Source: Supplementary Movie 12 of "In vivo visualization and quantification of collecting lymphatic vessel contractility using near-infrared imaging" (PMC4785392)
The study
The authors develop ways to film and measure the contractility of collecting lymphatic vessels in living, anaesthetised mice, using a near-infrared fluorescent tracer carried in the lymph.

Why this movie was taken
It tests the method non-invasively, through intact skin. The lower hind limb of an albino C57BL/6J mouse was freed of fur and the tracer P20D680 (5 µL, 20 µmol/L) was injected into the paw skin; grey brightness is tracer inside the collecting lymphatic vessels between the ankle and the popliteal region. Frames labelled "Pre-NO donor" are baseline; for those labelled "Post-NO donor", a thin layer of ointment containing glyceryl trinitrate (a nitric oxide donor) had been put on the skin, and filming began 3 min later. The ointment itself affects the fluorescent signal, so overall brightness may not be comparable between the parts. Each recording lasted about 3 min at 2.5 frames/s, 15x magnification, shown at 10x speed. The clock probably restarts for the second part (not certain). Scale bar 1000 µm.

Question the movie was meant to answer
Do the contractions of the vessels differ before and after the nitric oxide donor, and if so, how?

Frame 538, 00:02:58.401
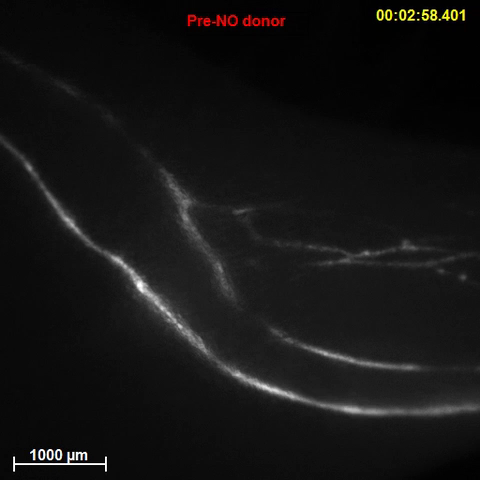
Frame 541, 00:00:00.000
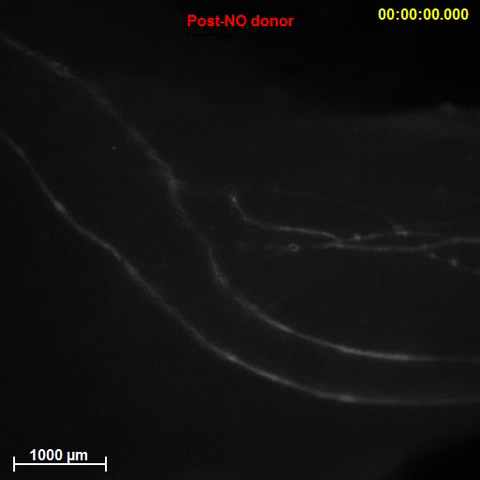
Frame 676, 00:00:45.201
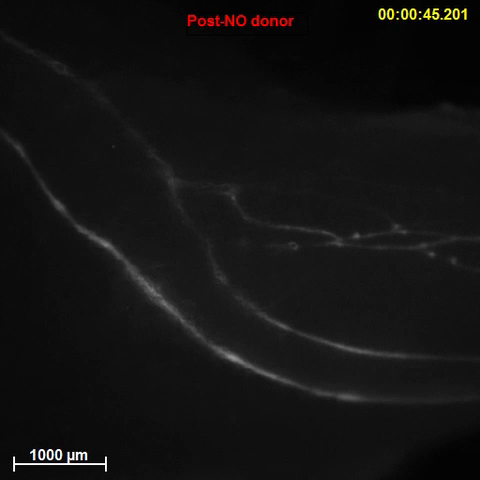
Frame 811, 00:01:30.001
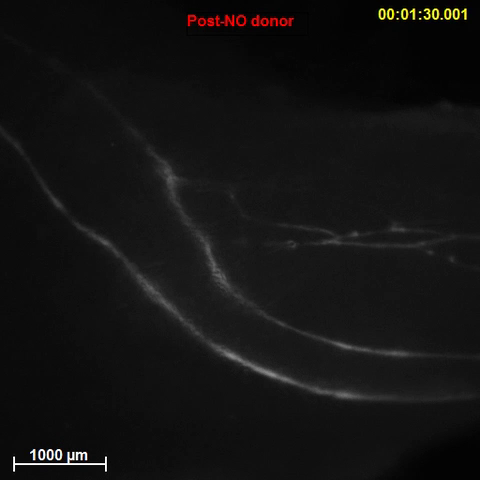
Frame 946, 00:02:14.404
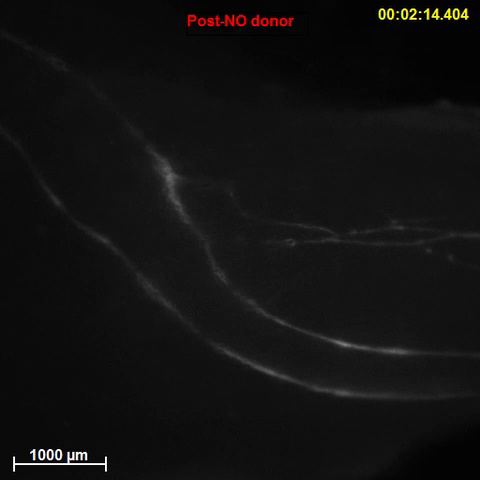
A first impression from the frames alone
Unsynchronised segment beats become forward waves along the whole visible vessel under the nitric oxide donor. Seen: at baseline, neighbouring segments were often full and empty in alternation, and several beats emptied from the bulge backward. Under the donor, most beats fill and empty the curved stretch, then the segment beside the bulge, then the vessel beyond, at about 3 mm/s and about every 7 s. Known: contractions conduct through coupled lymphatic muscle, and nitric oxide is expected to slow pacemaking through cGMP. Inference: with fewer competing pacemakers, one upstream site captures the whole vessel, so the donor slows the rate but improves coordination. Rivals are changed inflow pressure, leg position, or the ointment and its rubbing.

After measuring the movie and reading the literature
Lymph vessel segments pump in sequence under nitroglycerin
In one mouse, one of two leg lymph vessels changed from poorly coordinated segment beats to slower beats that mostly ran forward along its whole visible length after nitroglycerin ointment, but whether the drug caused this is untested.

Untested first: cause. No control-ointment movie, second donor leg or washout is supplied, and the neighbouring vessel under the same ointment did not switch. What follows is one vessel of two in one mouse.

Collecting lymphatics are chains of short pumps separated by valves. The first reader saw poorly synchronised segments become forward waves in the outer vessel. Space-time plots confirm the change. At baseline each site beats about 13.5 times a minute, 8% of beat peaks belong to runs of at least 5 mm, and runs of at least 1.5 mm go forward and backward about equally (19 against 17). Under the donor the rate is 7.7 a minute, 81% of peaks belong to long runs, and 19 of 19 long runs, from about 23 beats, go forward at about 2.7 mm/s. Shuffled data give none, and five detection settings agree.

The contrast has limits. Baseline was not wholly disordered: some neighbouring sites were positively correlated, and spans lengthened during baseline, the share of peaks in runs of 3 mm or more rising from 0.1 to about 0.4-0.5, while the weakest donor windows fell to 0.66. In the last donor minute correlation at 5 mm was no better than baseline. Troughs did not link.

The forward delay is uneven. One step near 2.5 mm is clear; others near 4.0 and 5.1 mm are weaker, with local reversals. They lie beside bright spots that may be valves. With a speed below the 7-8 mm/s seen in an isolated mouse popliteal vessel, this leans towards a relay in which each segment is filled by the one upstream, rather than the electrical capture that the first reader proposed. A passive bolus remains possible: vessel brightness fell clearly below its pre-beat level at only 5 of 12 sites.

Rising inflow is the main rival to the drug, since inflow pressure favours antegrade waves ex vivo. Control ointment left rate unchanged in six mice, but coordination was not reported.

The paper gives rate and amplitude from one region per vessel, with no propagation analysis in what I read. The nearest work, PMC12148206, maps waves ex vivo with endogenous NO and finds that pressure, not pulsatile NO, sets direction. A change to forward sequence across donor application was not found in the open literature searched; three relevant papers could not be opened. Space-time plots of the authors' remaining donor and control legs would settle it.

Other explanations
Mechanism. 1. One upstream pacemaker captures the vessel electrically (first reader). FOR: consistent forward runs; nearly simultaneous change within 1.35-2.4 mm. AGAINST: 2.7-2.9 mm/s is slower than 7-8 mm/s ex vivo and about 10 mm/s cited for conduction; but NO or temperature could slow conduction, untested. 0.25.
2. Passive bolus from a pump outside the field through relaxed vessel. FOR: short pulse on a quiet baseline, no undershoot at 7 of 12 sites. AGAINST: undershoot at 5 of 12, with slow refill seen in the traces at 2.3 mm. 0.3.
Cause. 3. Inflow pressure or time after injection. FOR: vessel brightening and longer spans before any donor; inflow pressure favours antegrade waves ex vivo. AGAINST: baseline rate showed no steady fall (13.0, 15.0, 12.2/min); donor share is high from its first 30 s (0.98), though over 3 min were not filmed between the parts. 0.35.
4. Ointment, rubbing or leg shift. FOR: the view is shifted between parts. AGAINST: control ointment left rate at 98%; inner vessel did not switch. Coordination with control ointment is unmeasured. 0.15.
5. Sampling, drift or halo artefact. AGAINST: same sampling in both parts, registration, shuffles, five settings. 0.05.

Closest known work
NEAREST: PMC12148206 (opened): space-time maps of rat mesenteric vessels ex vivo. Same: NO signalling against wave direction and extent. Differs: endogenous NO, no donor, ex vivo; pulsatile NO did not set direction, flow attenuated conduction, inflow pressure favoured antegrade waves. It says no earlier study tested flow/NO on direction, and that in vivo vessels are less entrained than ex vivo ones.
PMC7600536 (opened): mouse popliteal afferents in vivo; 92.6% of contractions start downstream and all cross the studied segment; 7-8 mm/s in an ex vivo example. Same vessel bed, no NO. Both the mosaic baseline and the forward donor runs here differ from it.
PMC5147819 (opened): model in which stretch by lymph from upstream triggers the next contraction. Same idea as the relay; no donor test found in the passages read.
PMC3744037 (opened in part; abstract): glyceryl trinitrate on rat tail, NIR packets, two vessels responding differently. Same drug and a vessel-specific response; no segment coordination in the passages read.
Left as new: a change, across donor application in vivo, from a partly disordered to a forward segment sequence, in one vessel. Kunert 2015, Weiler 2012 and Liao 2011 could not be opened, so novelty is provisional.

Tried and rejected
Trough linking (fails in the donor part). Preceding interval against span at baseline (no relation; events not independent). Inner vessel as a repeat (no switch). A smooth wave and a clean staircase (both too simple). Summed whole-vessel signal for volume conservation (CV 0.23 vs 0.26, not decisive). Movie 1 as a repeat (different vessel, slow sampling). Other movies not opened: by their legends none carries a NO donor or a leg view.

